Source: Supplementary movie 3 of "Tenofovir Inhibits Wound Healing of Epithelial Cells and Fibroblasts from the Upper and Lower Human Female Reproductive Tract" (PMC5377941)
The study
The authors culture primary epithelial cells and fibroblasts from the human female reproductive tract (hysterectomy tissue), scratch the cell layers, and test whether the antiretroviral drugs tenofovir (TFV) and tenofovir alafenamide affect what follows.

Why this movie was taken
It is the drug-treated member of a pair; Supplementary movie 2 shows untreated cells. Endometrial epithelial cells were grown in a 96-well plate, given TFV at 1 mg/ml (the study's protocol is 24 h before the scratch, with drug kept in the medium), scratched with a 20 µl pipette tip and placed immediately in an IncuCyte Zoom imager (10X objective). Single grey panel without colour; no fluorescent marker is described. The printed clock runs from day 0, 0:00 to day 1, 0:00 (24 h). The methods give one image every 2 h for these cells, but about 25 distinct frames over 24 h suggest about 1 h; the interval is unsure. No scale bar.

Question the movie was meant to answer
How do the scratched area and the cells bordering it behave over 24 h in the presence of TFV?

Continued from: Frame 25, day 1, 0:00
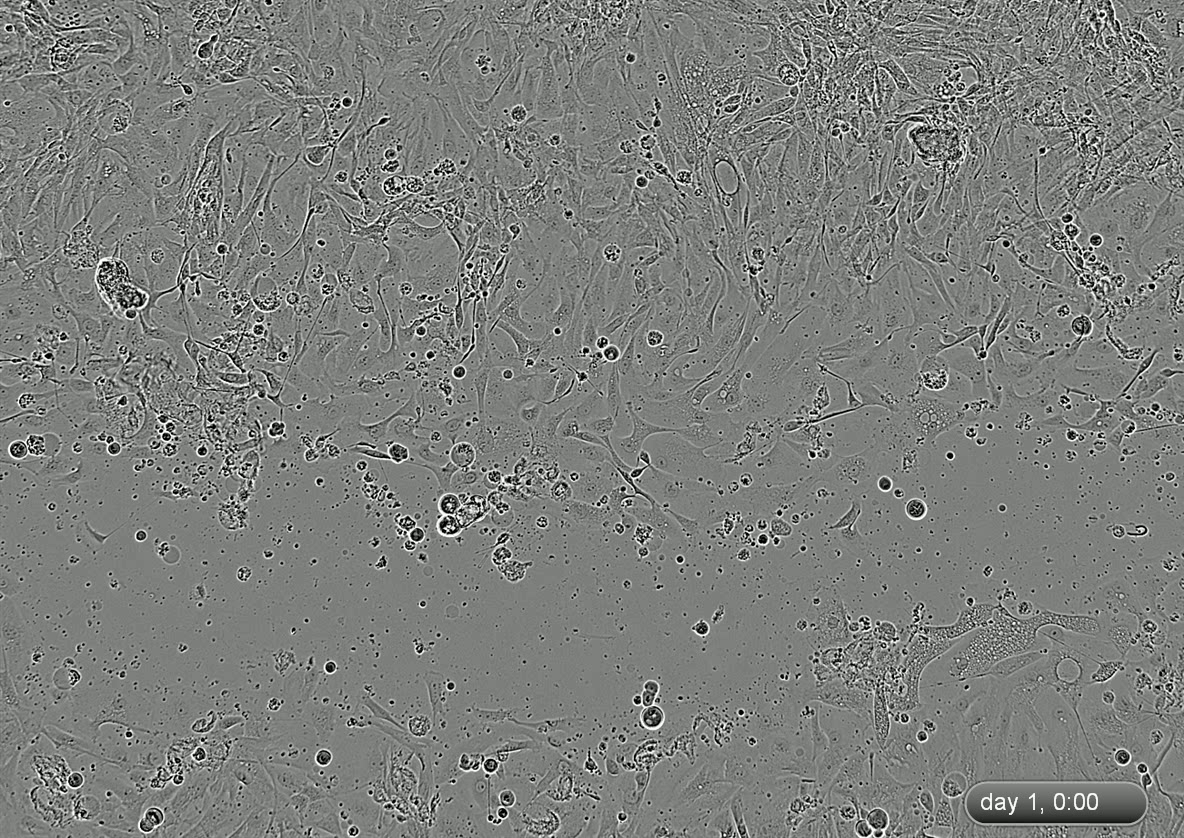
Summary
Border cells of the endometrial epithelial sheet crawl into the wound and draw some followers after them, so the sheet extends from its front. At 0:00 the torn margin was crumpled and retracted. By 1:00 its cells were flattening and had already advanced by up to a rounded cell's diameter, with thin fronts consistent with lamellipodia, although actin was not labelled. The opposite margin clearly joined by 7:00. The main margin kept a nearly constant pace, a little under half a rounded cell's diameter per hour, through thin fronts, elongated border cells and short-lived probes; at 18:00–19:00 one slender leader lost its forward arm. Between 20:00 and 24:00, individual cells and the bubbly cluster moved in local jumps, probably towed, carried or pushed. By 24:00 the gap had lost roughly 60% of its width but stayed open. Blebbing, blistering and fragmentation went on beside repair. No division was confirmed: one round pair became a single body that ballooned, and a cell that rounded at 13:00 stayed undivided to the end. Spreading and migration probably explain most of the closure, in line with other endometrial scratch cultures (PMC8636475).

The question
In TFV, the scratched area narrows steadily from both sides but does not close in 24 h. Its border cells remain attached, spread, elongate and migrate unevenly. The frames at 0:00, 7:00, 15:00 and 24:00 show this narrowing, which greatly exceeds the small field drift; 19:00 shows the irregular front. This dose therefore does not abolish migration. The untreated companion, with a gap of similar starting width if the magnification is the same, had its margins meeting by about 21:00–22:00, and a second untreated movie was nearly closed by 24:00. The TFV gap took about 16 h to halve, against about 9–11 h untreated. Slower closure in TFV is therefore likely, but one well per condition cannot establish it. Blebbed and ballooned cells also occur without drug, so the movies do not show that TFV caused the cell death. The missing scale bar prevents an absolute rate.

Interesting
1. Followers moved unequally. The left clump, nearer the edge, advanced by nearly four rounded-cell diameters, about a third of the margin's advance, and became two-lobed at 22:00, while the deeper right clump ended almost where it began. Traction may fade with distance, or the right clump may adhere more strongly. The difference is clear, its cause uncertain. Traction-force microscopy, with E-cadherin disrupted, would test this.

2. Isolated cells stayed capable of attaching and moving. One became a spindle and slid along its axis by about half a rounded cell's diameter per hour from 11:00 until it left view after 21:00. Another lay round and still in the gap until 18:00, then flattened and put out thin processes from 19:00. They could be stromal fibroblasts or epithelial cells in a mesenchymal-like state. The behaviour is confident, identity is not. Cytokeratin and vimentin staining after tracking would separate these.

3. Large granular cells formed the opposite margin's dome and arch, and still spread at 24:00. The granules could be lipid droplets, vacuoles or secretory material. Similar granular, vacuole-filled cells are common in the untreated movies, so they need no drug to form and more likely reflect culture, stress or senescence. Lipid and lysosome dyes, with counts compared across TFV doses, would show what they hold and whether TFV makes them more frequent.

